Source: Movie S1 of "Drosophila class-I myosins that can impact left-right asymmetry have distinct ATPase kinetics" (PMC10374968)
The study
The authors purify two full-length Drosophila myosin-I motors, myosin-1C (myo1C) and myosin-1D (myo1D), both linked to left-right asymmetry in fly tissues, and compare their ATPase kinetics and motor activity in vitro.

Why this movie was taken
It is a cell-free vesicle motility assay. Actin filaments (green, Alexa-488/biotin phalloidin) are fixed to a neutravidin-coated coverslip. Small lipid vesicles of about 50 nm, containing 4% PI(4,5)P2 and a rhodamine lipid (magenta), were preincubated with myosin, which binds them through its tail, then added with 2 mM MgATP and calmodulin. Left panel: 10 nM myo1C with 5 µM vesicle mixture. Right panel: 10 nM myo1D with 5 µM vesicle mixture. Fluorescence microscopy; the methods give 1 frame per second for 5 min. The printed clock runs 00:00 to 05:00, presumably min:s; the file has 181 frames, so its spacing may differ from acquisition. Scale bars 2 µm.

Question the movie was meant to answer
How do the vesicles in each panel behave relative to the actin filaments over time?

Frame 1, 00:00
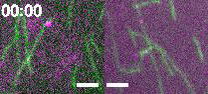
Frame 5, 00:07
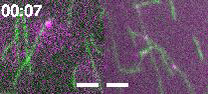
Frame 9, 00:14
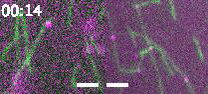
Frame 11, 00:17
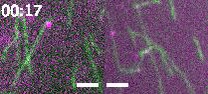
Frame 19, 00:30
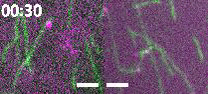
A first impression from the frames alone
Myo1D carries ~50 nm vesicles in directed runs of several micrometres, repeated on the same tracks in fixed directions. Seen: many rhodamine spots follow actin at mostly 0.15-0.25 µm/s for up to about 6 µm. Each main track repeats its own direction, and directions differ between tracks, so flow or drift cannot explain the motion. Known: other class-I myosins are generally single-headed, and a lone motor is not expected to travel micrometres. Inference: teams of membrane-anchored myo1D keep the vesicle tethered, and filament polarity sets direction. Sustained cargo transport by a motor linked to left-right asymmetry is the main positive result for this panel.

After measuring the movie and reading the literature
Fly myosin-1D carries vesicles along actin
In one movie field, small lipid vesicles coated with the fly motor myosin-1D run micrometres along fixed actin filaments, usually one way per filament, as the source paper already reports, but their running speed is about four times the average it prints.

The decisive controls, no ATP, no myosin and polarity-marked actin, are not available, and there is one movie, so what follows is motion seen in one field and a cause inferred.

Class-I myosins are single-headed, so it is not obvious that they can carry cargo. In the myo1D panel 17 of 22 tracks move more than 1.2 µm; linking the same spots in shuffled order gives 0, 0 and 1. Kymographs show straight streaks broken by stops. Runs are mostly 2-6 µm and 14 of them average 0.215 ± 0.038 µm/s. Filaments do not drift.

Direction is fixed on the simple tracks: 7 of 7 runs up the far-left filament, 3 of 3 down the thin one, 2 of 2 tracked along the long one. Two events limit the claim. One bright vesicle reversed four times at the bend, and one run on the branch beside the long filament went the opposite way. Antiparallel filaments would give both, and the second argues against flow, but polarity was not marked.

The myo1C panel has one static spot and no tracked runs, but that absence is weaker than it looks. Synthetic runs of median myo1D brightness were recovered by the tracker only 15 times in 30, and dim ones never. Kymographs do better: inserted runs stood out in 4 of 6 cases and no real streak did on five filaments. Dim myo1C runs in the noisy first and last stretches cannot be excluded.

Teams of motors are likely from concentrations (my arithmetic) and are drawn in Fig. 10D, but nothing here counts motors and brightness does not predict speed.

The finding is the paper's headline: processive motility, whole-filament runs and track switching, citing this movie, with speeds and run lengths in Fig. 10E. It is not new.

One mismatch is worth noting. The paper prints 53 ± 32 nm/s, a quarter of the running speed here, and its points stop at the 200 nm/s axis top. Including pauses, my whole-track mean is still 126 nm/s, with 9 of 22 tracks below 100. The period-3 step pattern supports the printed clock, though only one of three rounding schemes fits better than even spacing. Stuck particles, a tracking limit or a fast field could account for the rest; I cannot tell which. Drosophila myosin ID on a membrane glides actin at 178 ± 26 nm/s, so the running speed is probably ordinary.

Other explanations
1. Flow or drift. Against: opposite directions on different filaments, zero filament drift, pauses. <1%.
2. Diffusion along actin with chance directed stretches. Against: straight streaks, 7 of 7 same direction on one track, shuffled linking gives 0-1 long tracks. For: back-and-forth at the bend, though it is straight runs with stops. 2%.
3. A single myo1D molecule is processive. Not excluded by the movie; high duty ratio helps, but one head must let go every cycle. Motor number untested. About 20%.
4. Some spots are clusters or larger liposomes, not 50 nm vesicles. Brightness varies about fourfold; size is below resolution. About 30% for the brightest; transport reading unchanged.
5. Speed inflated by clock or scale bar. Against: the 2:2:1 step pattern with the Methods interval, and spot FWHM about 0.48 µm, which a fourfold scale error would put below diffraction. For: only one rounding scheme fits well, and the bar cannot be checked independently. 7%.

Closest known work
PMC10374968 (source, opened): same movie, same claim. Left over: my run/pause separation, the reversals, and a running speed above its printed mean.
PMC12771316 (opened): Drosophila myosin ID on PI(4,5)P2 membrane in droplets moves actin at 178 ± 26 nm/s (n=32). Same motor and anchoring, similar speed; differs as filament gliding, not vesicle transport.
PMC10646037 (opened): membrane-bound myosin IC corkscrewing; cites the source for processive vesicles with both IC and ID, although the source reports no motility for myo1C.
PMC5461480 (opened): myosin Va teams carry 350 nm liposomes and turn at crossings; differs in using a two-headed processive motor.
PMC6107537 (opened): zebrafish Myo1d in vacuole delivery, in vivo.

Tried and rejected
Duplicate frames and drift: none. Chance linking: rejected by shuffled order. Wrong clock: period-3 pattern found, periods 2 and 5 flat, but 'round' and 'floor' frame times fit worse than even spacing. Brightness as motor number: no relation. The tracker as proof of no myo1C runs: rejected as too insensitive after synthetic runs; replaced by kymographs, whose first version missed the main filament and was redone. Gaussian fits to the left spot failed on wrong coordinates and are unused. One script failed on a syntax error.

